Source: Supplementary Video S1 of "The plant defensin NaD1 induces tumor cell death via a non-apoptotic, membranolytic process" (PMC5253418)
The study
The authors treat cultured human tumor cell lines with NaD1, a defensin peptide from ornamental tobacco (Nicotiana alata), at low (below 10 µM) concentrations for up to 24 h, and ask how it affects the cells and by what mechanism.

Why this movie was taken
To follow mitochondria and the plasma membrane together in the same living cells. Adherent MM170 human melanoma cells were preloaded with MitoTracker Red (red; its accumulation in mitochondria depends on mitochondrial membrane potential, so it is an indirect measure of it). The medium contains 4 kDa FITC-dextran (green); green inside a cell would indicate loss of plasma membrane integrity. NaD1 is present at 1.25 µM. Single-panel confocal laser scanning movie, 63x oil objective, 37 °C and 5% CO2. Images were taken every 30 s in sessions of 4 h; the printed clock (h:min:s) runs from about 1:40:02 to 2:24:04 in this file. Scale bar 10 µm.

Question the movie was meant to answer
Do the red mitochondrial signal and the distribution of green dextran change in individual cells during treatment, and how are any changes timed relative to each other?

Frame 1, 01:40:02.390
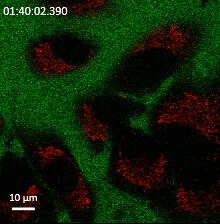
These MM170 melanoma cells are still sealed and their mitochondria still hold MitoTracker, although NaD1 is already in the medium. Each cell depends on two membranes. The plasma membrane keeps large solutes out and maintains ion gradients. The inner mitochondrial membrane holds the potential, negative inside, that respiration builds and ATP synthase spends, and this potential also draws the cationic MitoTracker into the matrix.

In other work, NaD1 at higher doses enters tumor cells, binds the phosphoinositide PI(4,5)P2 on the inner leaflet and causes blebbing and lysis. The experiment asks what a dose well below that, 1.25 µM, does to each membrane, and which fails first in a given cell.

At this point FITC-dextran fills the medium and the narrow clefts between neighbours but stops at every cell border, so no cell in view is visibly permeable to a 4 kDa molecule. MitoTracker marks dense, grainy mitochondrial networks packed around or to one side of large unlabelled ovals, probably the nuclei. Signal differs somewhat between cells, which could reflect dye loading or focal plane as much as potential. With no pre-treatment frame, subtle earlier depolarization cannot be excluded; this is the baseline for what follows.

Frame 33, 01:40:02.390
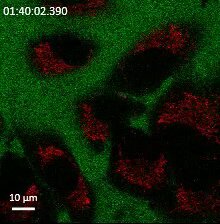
The cells are holding both membranes intact. The clock has returned to 01:40:02, so this frame replays the starting moment and its small differences from the previous one are not biological change. In the roughly four and a half minutes played before the return, up to 01:44:32, every cell visible in the field kept excluding FITC-dextran and kept MitoTracker in its perinuclear mitochondrial networks, with no sustained loss in any cell.

A 4 kDa dextran would probably spread through a cell within minutes of a large breach, so sustained large pores are unlikely here. Leaks of ions or smaller solutes would go undetected. The steady mitochondrial signal argues against abrupt depolarization, though bound dye could lag behind a small drop in potential. The steadiness also suggests that scanning every 30 s causes little bleaching over minutes, which would make a later abrupt loss in a single cell easier to attribute to its mitochondria.

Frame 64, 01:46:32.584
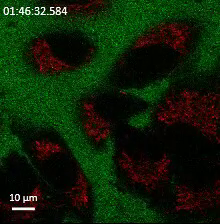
The melanoma cells remain sealed and their mitochondria stay charged enough to hold MitoTracker, now two minutes past the part already seen. FITC-dextran still stops at every cell border, and each perinuclear network keeps its grainy texture with no progressive loss of signal, so neither membrane has visibly failed first.

What does change, slowly, is the cell edges. The elongated upper cell draws back from its neighbours below, and the dextran-filled cleft between them widens by about a fifth, mostly after 01:44. The small central cell has drawn in part of the short tail below its network, but it keeps the tapered, mitochondria-free lobe beside its probable nucleus at nearly full size. This gradual reshaping is probably ordinary actomyosin-driven edge movement, which would need ATP and working cytoskeletal control. Early NaD1-induced shrinkage or retraction is possible, but the changes are small and not shared by all cells, and a slight focus shift could also alter borders in one optical section. No blebs are visible.

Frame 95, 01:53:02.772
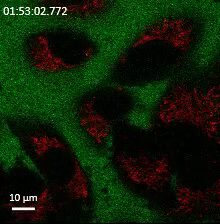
The melanoma cells still keep both membranes working while their contacts loosen. The two neighbours at the lower left part along their shared border: the hairline cleft already between them opens into a wedge by about 01:48 and then changes little. FITC-dextran follows this space but enters neither cell, so this is separation between cells, not permeabilization.

The small central cell pulls in the tapered, mitochondria-free lobe beside its probable nucleus, leaving a rounded edge. The withdrawal is gradual at first, and about half of it comes after 01:51:30.

Weakened adhesion with continued actomyosin contraction would explain both retractions; ordinary motility or early NaD1 stress could be the cause, and there is no untreated cell to compare.

MitoTracker persists in every cell. In the large right-hand cell, mitochondria now resolve as threads, possibly through a focus shift, which gives no sign of the fragmentation common after depolarization.

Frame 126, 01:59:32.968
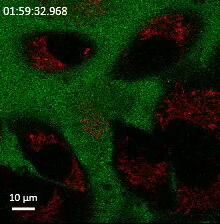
The plasma membrane of the small central cell has failed, and medium solutes have flooded in. At 01:58:32 this cell still excluded FITC-dextran; a faint trace is inside by 01:59:02, and by 01:59:32 cytoplasm and probable nucleus both hold roughly two-thirds of the medium's signal, as expected because 4 kDa dextran passes nuclear pores. The cell cut off by the upper edge fills over the same minute without touching it, while the other cells in view stay sealed. Filling this fast suggests a sudden, large breach; NaD1 disrupting the membrane directly or a cell-death pathway could cause it.

The central cell's MitoTracker drifts down by about a fifth between 01:52 and 01:58:32, no more than in some sealed cells, then drops by a further 40% in the minute when dextran enters. Depolarization therefore probably accompanies the breach, although retained dye does not prove a remaining potential.

In the sealed upper cell of the lower-left pair, one of two mitochondrial clusters fades to about a quarter between 01:56:32 and 01:57:02 and regains two-thirds by 01:58:32, while the other cluster holds. Movement out of the section explains this most simply; a local, reversible depolarization is possible. The central cell's earlier retraction may have been a warning sign, but neighbours that also retracted remain intact. No blebs are visible.

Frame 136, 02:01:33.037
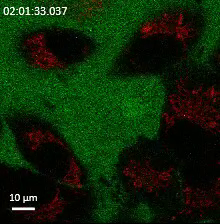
The breached central cell loses its remaining mitochondrial signal, which places most of this loss after plasma membrane failure. Its MitoTracker grains are weaker at 02:00:03 and essentially gone by 02:00:33, about 90 s after dextran first appeared inside, while sealed neighbours keep theirs, so bleaching is an unlikely cause. Once the cytosol mixes with medium, calcium entry and loss of respiratory substrates would probably collapse the potential and release the dye; local movement out of focus could contribute. Dextran now evens out across the cell at the level of the medium, except in one patch, probably the nucleus, that is about a quarter brighter than the medium. The other breached cell, at the upper edge, still shows MitoTracker amid dextran, so the lag varies between cells.

The sealed lower neighbour abruptly withdraws its pointed corner between 02:01:03 and 02:01:33, leaving a rounded, hazier edge. Its interior still largely excludes dextran, and its mitochondria remain labelled. This may be adhesion failure under tension or early membrane damage, and it resembles the central cell's earlier retraction.

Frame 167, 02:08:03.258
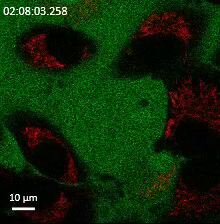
The plasma membrane of the lower neighbour has now failed too: FITC-dextran floods it between 02:01:33 and 02:02:03, within a minute of its sudden retraction. That timing makes early membrane damage a likelier reading of the retraction than simple adhesion failure. Its probable nucleus fills at least as fast as the cytoplasm and reaches the level of the medium by about 02:03:30, whereas the cytoplasm stays near 70% of it, probably because organelles occupy part of that volume. In the central cell the probable nucleus does something different: its dextran signal climbs 40-50% above the medium, peaks near 02:03:30 and fades back by about 02:07. Diffusion alone cannot exceed the medium, so transient binding or a change in dye brightness is probable.

The lower neighbour's mitochondria kept MitoTracker up to the breach and hold a little over half of it six minutes later, as the network shrinks from a broad arc to a band beside the nucleus. This suggests gradual collapse or dye loss after the membrane opened. The upper-edge cell also keeps label, so the central cell's rapid loss is not the rule. Retained dye may be bound rather than held by potential.

The sealed large neighbour pushes a small dextran-excluding protrusion into the vacated space from about 02:05, a possible bleb or ordinary edge extension, while its mitochondria stay labelled.

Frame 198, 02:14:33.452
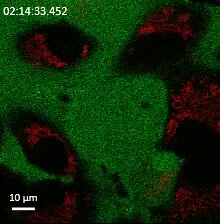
No further cell loses its plasma membrane in this interval. After three breaches within about three and a half minutes, the remaining melanoma cells exclude FITC-dextran for another 12 minutes and keep MitoTracker in their perinuclear networks. At the same dose, cells therefore differ in when they fail, as reported for PC3 tumor cells given a higher NaD1 dose (PMC3968744), perhaps through differences in NaD1 binding, membrane repair or stress state.

In the breached lower neighbour, the band of label beside the probable nucleus keeps fading at much the same pace, to about 40% of its level at the breach, with a half-life near nine minutes. So slow a decline, 12 minutes after flooding, fits dye leaching from mitochondria better than working respiration. Label in the upper-edge cell nearly vanishes by 02:11:30, although that cell also shifts within the section.

The lower-left pair keeps separating, and dextran broadens along their cleft without entering either cell. The large neighbour mostly withdraws its small protrusion after 02:12. Such reversible movement fits ordinary edge dynamics or a transient bleb, and no breach has followed so far, so retraction alone does not predict imminent lysis.

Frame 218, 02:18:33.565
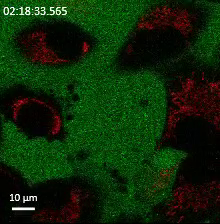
The upper cell of the lower-left pair loses its last anchorage and rounds up while both membranes hold. Between 02:16:03 and 02:16:33 it breaks away from its lower neighbour, leaving a tapered tail that thins and is pulled in by 02:18:03, as the cell body recoils away from the former contact. Slow cleft widening followed by quick recoil suggests adhesions giving way under actomyosin tension, perhaps through NaD1-induced stress.

Its mitochondria, previously in a large cluster at one end and a smaller one at the other, now form an arc around the probable nucleus. They keep strong MitoTracker signal, so this looks like repacking as the cell rounds, not depolarization. FITC-dextran stays out two minutes after detachment, longer than the lower neighbour lasted after its retraction.

Several small round bodies that exclude dextran collect beside this cell by 02:18:03, where only one or two lay before it detached. They could be blebs, shed vesicles or retraction fibres cut in cross-section; one section cannot show whether they remain attached. No other cell breaches.

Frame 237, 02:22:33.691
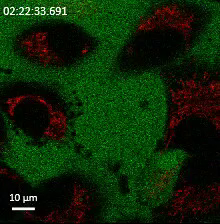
The detached cell keeps reorganizing with both membranes still holding, six minutes after it broke free. Its mitochondria, a thin arc around the probable nucleus at 02:18:33, thicken into a broad, grainy mass on the side facing the vacated space, mostly by 02:20:33. MitoTracker stays strong there and FITC-dextran stays out, so this is repacking or a different level of a rounding cell entering the section, not depolarization.

The small dextran-excluding bodies beside it spread into a loose fringe along the same flank and the underside. Because they exclude dextran, they are probably membrane-enclosed. Their scatter just outside a retracting margin fits retraction fibres cut in cross-section, though small blebs or shed vesicles induced by NaD1 remain possible.

No further cell is breached. The breached lower neighbour still holds about a quarter of its label 20 minutes after flooding, and the decline remains slow, as expected if retained dye is leaching from mitochondria that no longer respire. Detachment, like retraction, has not led promptly to lysis here.

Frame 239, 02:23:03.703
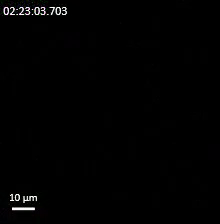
This frame says nothing about the melanoma cells, because the optical signal itself is gone. FITC-dextran in the open medium disappears within the same 30 s as MitoTracker in every cell, sealed or breached. No cellular process could clear dextran from the whole bath that fast, so a lapse in illumination, detection or recording is the likely cause. In particular, this is not a synchronous mitochondrial depolarization: loss of potential would remove MitoTracker but leave the dextran around the cells.

The last readable state, at 02:22:33, therefore stands. Three cells had lost plasma membrane integrity, and in the two followed closely, clear mitochondrial label persisted until dextran entered, then declined at very different rates. The detached cell and the other sealed neighbours still held MitoTracker and excluded dextran. Whether any of them fails after that point cannot be judged unless the signal returns.

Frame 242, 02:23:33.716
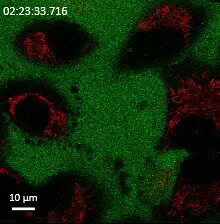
The sealed melanoma cells have come through the gap unchanged, with MitoTracker in their mitochondria and FITC-dextran still outside. Both signals return together within 30 s, in the same cells and compartments as before, which confirms that the blank frame was a lapse in imaging. The cells were preloaded with MitoTracker, so mitochondria that had really released it would be unlikely to regain the same labelled networks this quickly.

The detached cell keeps its strong mitochondrial arc and grainy mass around the probable nucleus, and the dextran-excluding bodies still fringe its flank and underside. It has now stayed sealed for about seven minutes since breaking free. The breached central cell is nearly indistinguishable from the medium, consistent with dextran having equilibrated; a small dextran-poor patch where it lay could be a dense remnant such as a nucleolus. The breached lower neighbour retains its faint label, probably bound dye. No new breach has occurred.

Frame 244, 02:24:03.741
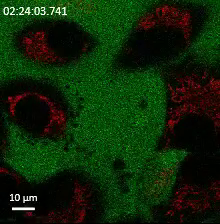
The melanoma cells keep the state they had before: sealed cells still exclude FITC-dextran and hold MitoTracker, and no new breach occurs in these 30 s.

Only the fringe of the detached cell changes. The largest dextran-excluding body on its flank is no longer there, and smaller ones appear in new places, while the dark body near the breached lower neighbour stays put. Such quick rearrangement weakens the earlier retraction-fibre reading, since anchored fibres should hold position. Small blebs or loosely tethered vesicles moving through the section now seem more likely, though one optical plane cannot separate these. The cell's mitochondrial arc stays bright, so this surface activity comes without visible depolarization.

Across the movie, dextran entry is abrupt and cell-specific, and clear mitochondrial label persists until it in the two cells followed closely. That order fits plasma membrane failure preceding mitochondrial collapse, but small leaks or modest depolarization beforehand would go unseen.

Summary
The plasma membrane keeps solutes out, while the potential across the inner mitochondrial membrane draws MitoTracker into the matrix. NaD1 at 1.25 µM is present throughout. From 01:40 to 01:58:32 every visible melanoma cell excludes FITC-dextran and holds MitoTracker, although some cells withdraw lobes and contacts loosen. Dextran enters the central cell and the upper-edge cell together, faintly by 01:59:02 and plainly by 01:59:32. The lower neighbour retracts a corner by 02:01:33 and is flooded by 02:02:03. The central cell loses its label by about 02:00:33, whereas the other two lose most of theirs over many minutes, in the lower neighbour with a half-life near nine minutes. No further breach follows. One sealed cell breaks from its neighbour just after 02:16, rounds up and repacks its labelled mitochondria, with small dextran-excluding bodies gathering beside it. The blank frame at 02:23:03 is an imaging lapse. At 02:24:03 the sealed cells still hold both membranes. Abrupt flooding suggests sudden large breaches, but their molecular cause is not visible.

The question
Partly answered. Both signals change in individual cells, and the main MitoTracker loss comes with or after dextran entry. In the central cell label drifts down by about a fifth up to 01:58:32, no more than in some sealed cells, then collapses from 01:59:02, when dextran is first seen, to essentially nothing at 02:00:33. The lower neighbour is labelled and largely sealed at 02:01:33, flooded by 02:02:03, and holds a little over half of its label at 02:08:03 and about a fifth at 02:24:03. Sealed cells show no sustained MitoTracker loss; one mitochondrial cluster fades sharply at 01:57 and recovers, probably by moving through the section. This argues against obvious mitochondrial depolarization well before permeabilization. Small potential drops, leaks below 4 kDa and changes before 01:40 would be missed, retained dye may be bound, and only three cells fail. Without an untreated control, the movie cannot attribute the failures to NaD1.

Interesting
1. Three cells fail within about three and a half minutes, two non-touching cells within the same minute and two that are adjacent, while others survive more than 20 minutes longer. Differences in NaD1 binding or repair, or damage signals from a dying neighbour, could explain this. The heterogeneity is clear; the clustering may be chance. Labelled NaD1, a calcium sensor and spatial statistics over many fields would test it.

2. Retraction preceded failure in the central cell and lower neighbour, but the detached cell stays sealed for at least seven minutes. Loss of adhesion may be a stress response separable from lysis, or ordinary motility. Confidence is moderate that the two can separate, low on cause. Untreated controls, adhesion markers and myosin inhibition would help.

3. Dextran-excluding bodies gather beside the detached cell and rearrange within 30 s. They could be blebs or vesicles shed to remove damaged membrane; retraction fibres seem less likely. Confidence in their origin is low. A membrane dye, an ESCRT-III reporter and fast z-stacks could distinguish these.

4. After its breach, the central cell's probable nucleus briefly holds 40-50% more dextran signal than the medium, which diffusion alone cannot produce. Binding to nuclear contents or a change in dye brightness could explain it. Confidence in the event is good, in its cause low. A second, chemically different tracer would separate the two.

